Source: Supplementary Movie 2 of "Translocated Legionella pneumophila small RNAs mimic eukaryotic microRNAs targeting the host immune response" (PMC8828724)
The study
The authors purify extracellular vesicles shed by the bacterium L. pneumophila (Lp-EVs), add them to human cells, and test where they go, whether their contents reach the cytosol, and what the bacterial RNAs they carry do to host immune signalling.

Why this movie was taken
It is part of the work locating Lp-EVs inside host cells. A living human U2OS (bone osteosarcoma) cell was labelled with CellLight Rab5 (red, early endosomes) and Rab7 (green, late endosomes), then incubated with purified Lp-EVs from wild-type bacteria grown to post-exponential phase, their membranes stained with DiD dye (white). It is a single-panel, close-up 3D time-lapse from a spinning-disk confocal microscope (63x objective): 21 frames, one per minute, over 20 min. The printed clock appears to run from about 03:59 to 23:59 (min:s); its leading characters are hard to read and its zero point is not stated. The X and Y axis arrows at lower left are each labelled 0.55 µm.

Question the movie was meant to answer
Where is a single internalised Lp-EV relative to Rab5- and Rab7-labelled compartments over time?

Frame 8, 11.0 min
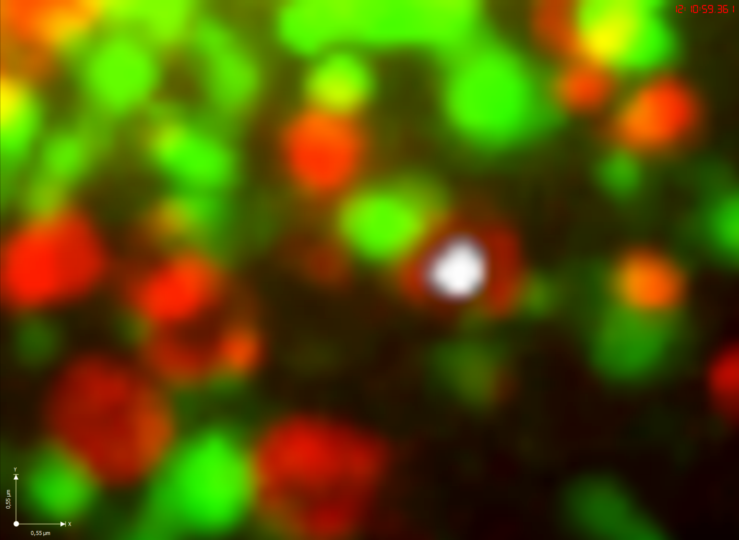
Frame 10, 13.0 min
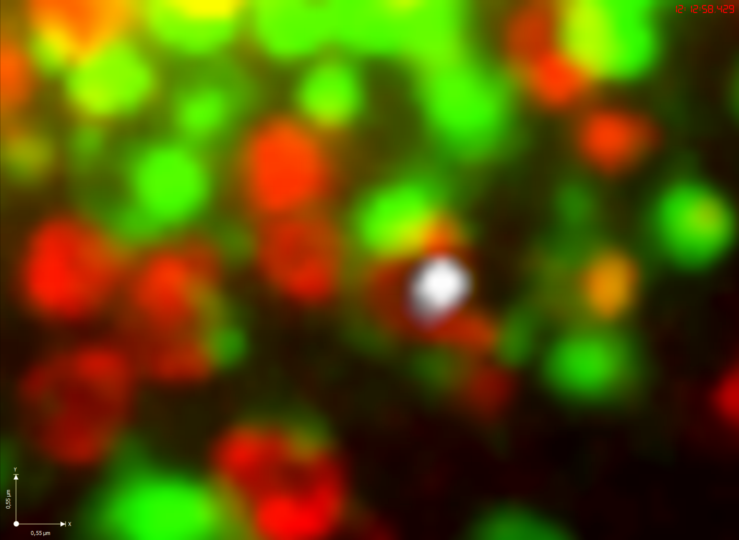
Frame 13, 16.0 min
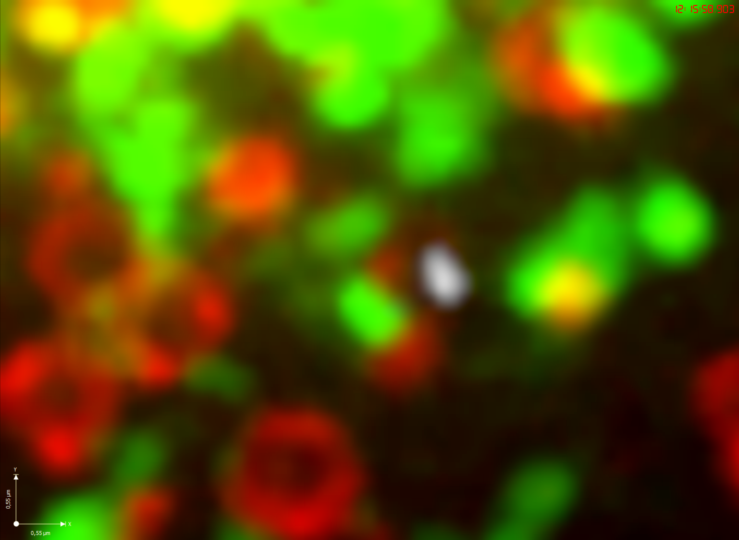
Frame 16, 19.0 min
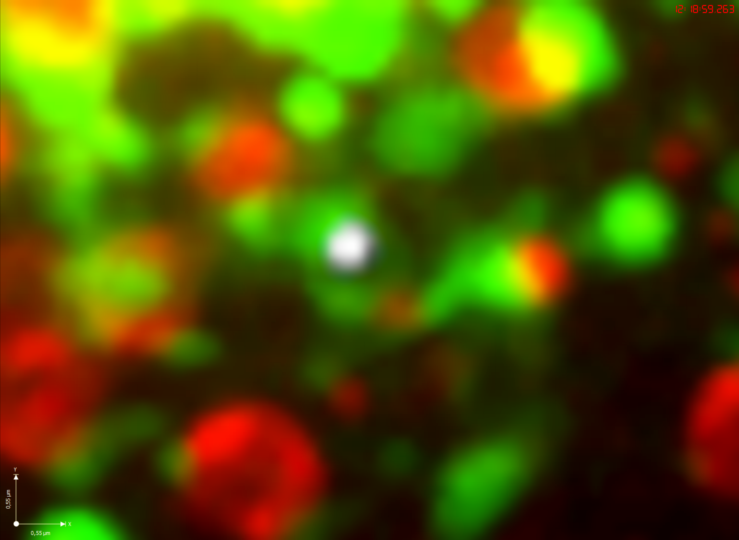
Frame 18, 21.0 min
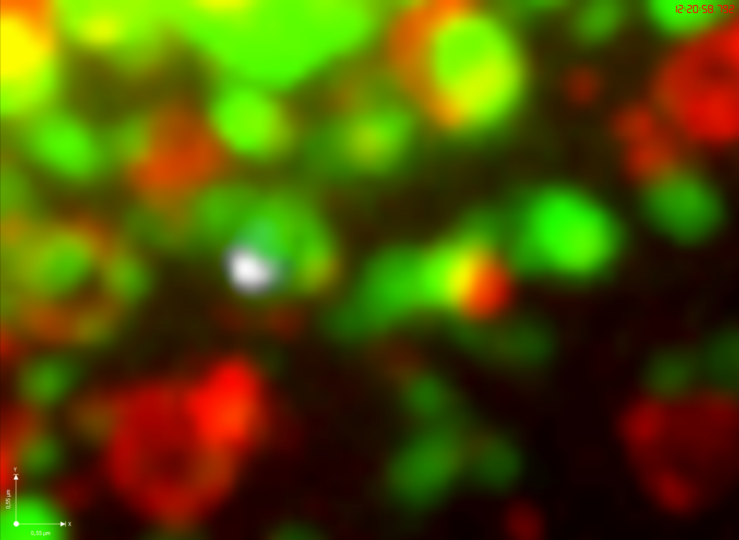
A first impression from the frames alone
The cargo jumps onto a nearly stationary Rab7 body after a brief interval with little Rab5 or Rab7 around it. Seen: Rab5 around the Lp-EV falls to faint arcs or patches at 15-16 min without a Rab7 rim; a bright Rab7 body lies between two Rab5 patches at 16 min; by 17 min that body is in almost the same place while the Lp-EV has moved roughly 0.7 µm onto it, leaving Rab5 patches behind. Known: in gradual conversion Rab7 builds up on the same rim before Rab5 falls. Inference: the cargo, or a Rab5-poor carrier holding it, may be handed to a pre-existing Rab7 compartment by fusion. The Rab-poor interval could be a real intermediate. The DiD also dims at 16 min, so focus loss remains a rival.

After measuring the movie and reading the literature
Bacterial vesicle joins a neighbouring late endosome
In the one event filmed, a bacterial vesicle in a human cell moves onto a late-endosome body that was already beside it, and the single dim frame just before is too little to show a marker-free stage or a hand-over by fusion.

One event, in one cell, in the only movie with these labels. The tests that could decide it (z-stack, seconds-scale imaging, lumen dye) cannot be run on this file.

What speaks against the proposed story comes first. The first reader saw a brief state with little Rab5 or Rab7, then a jump onto a still Rab7 body. At 15 min Rab7 is within 0-4 px of the vesicle; only the 16-min frame has a clear gap in this window (27-35 px), and by 17 min the gap is zero. In that frame Rab5 and Rab7 coverage is ordinary for random places in the field, and the DiD is dim and elongated. The vesicle moves 41 px out against the local field and 62 px back; a larger relative move of 85 px occurs at the end without such a marker switch.

What is seen: between 16 and 17 min the vesicle moves about 0.7 um towards a Rab7 body whose centroid shifts by 8 px; their distance falls from 81 to 37 px. Two Rab5 patches flank the body before the move, and no Rab5 is near the vesicle after it. The marker switch holds at three thresholds per channel.

My reading, inferred, is ordinary maturation beside a Rab7 body, sampled too slowly, at about 60%. Rab5 falls over minutes and, the odd frame aside, Rab7 rises. Against it: Rab7 proximity is intermittent, 31-56% of random discs also touch Rab7, and Rab5 signal returns near the vesicle in the last frames. The Rab7 rise is mostly the neighbour, not an even rim.

Hand-over to a separate late endosome is possible. A faint DiD satellite sits on the Rab7 body's edge one frame early, but it is in 1 of 21 frames and may be a second vesicle, blur or a timing lag. Depth or channel timing is the other rival: the published side views show the DiD spot strongly stretched in depth, and Methods give no channel order. Docking, fusion and conversion are all untested.

The paper shows only the first and last states and calls the change progressive; I found no mention of the step in the text read. The nearest opened paper shows Rab5 macropinosomes meeting and fusing with Rab7 ones in Dictyostelium, with a suggestive human example; DiD-labelled dengue virus passes from Rab5 to Rab7 endosomes. What is left as new is the cargo, in one event.

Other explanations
A. Real hand-over to a separate, pre-existing Rab7 compartment (about 20%; 1 event). FOR: nearly still Rab7 body, distance 81 to 37 px, Rab5 patches left out; faint DiD on the body one frame earlier. AGAINST: one dim frame carries it; Rab7 at 0-4 px one frame before; the satellite seen in 1 of 21 frames, 18-19 of 255, on the edge of the body, and could be a second vesicle, axial blur or timing lag. Missing test: lumen dye transfer, cannot be run. 
B. Depth overlap, focus change or sequential channel timing (about 20%). FOR: frame 13 dim and elongated; DiD strongly stretched in depth in the published orthogonal views, and above the red signal at T0; 5-7 of 10-12 Rab5 bodies lie within 12 px of Rab7 in each of 5 frames; Methods give no channel order or z-step. AGAINST: Rab7 gap is 0-4 px at all thresholds in frames 14-20, and frame-14 Rab5 coverage of 0 is below all 100 random spots. Missing test: z-stack, not available. 
C. Repeated frame or field drift: rejected. Frame differences are 14-22 grey levels; the 62 px move remains after local field correction.

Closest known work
Nearest: PMC8980073 (opened by keyword). Rab5 macropinosomes are surrounded by and fuse with smaller Rab7 macropinosomes during Rab5-to-Rab7 transition in Dictyostelium, with luminal DQ-BSA transfer; in human HT1080 cells the authors say it 'appears to follow' such fusion. Same: Rab7 bodies beside a Rab5 cargo compartment as Rab5 is lost. Differs: macropinosomes, a fusion test, second-scale imaging. 
PMC2592694 (opened): DiD-labelled dengue virions in Rab5 endosomes that gain Rab7 and lose Rab5. Same dye and markers; virus, not bacterial EV. 
PMC4065388 (opened): retrovirus vesicles merge with existing Rab5 endosomes or slowly gain Rab5; Rab7 later. 
PMC10397212 (opened): collision and fusion trigger APPL1-to-EEA1 conversion; an earlier step. It cites Vonderheit & Helenius 2005, which I could not open. 
Not opened, search abstracts only: PMC9359993, PMC10561282 and PMC5524687. 
Left as new: only the cargo (one Legionella EV), not the route.

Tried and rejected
Duplicate frames and drift: rejected. Global phase correlation gave unstable shifts; local templates used instead, noisy for Rab5 in frames 13-14. Rab-poor interval against random spots: not unusual. Continuous Rab7 contact from frame 6, which I first assumed: not borne out; gaps of 19 and 15 px in frames 6 and 8. Satellite as a ghost of the next frame: position (396,308) differs from the frame-14 Lp-EV (376,282), so not a simple ghost, but compression is not excluded. About 6% of the 45-65 px ring is bright Rab7, but the satellite lies at its edge, one event. DiD background is clipped to zero, so fainter links may be hidden. Volocity rendering (slice or projection) is not known.

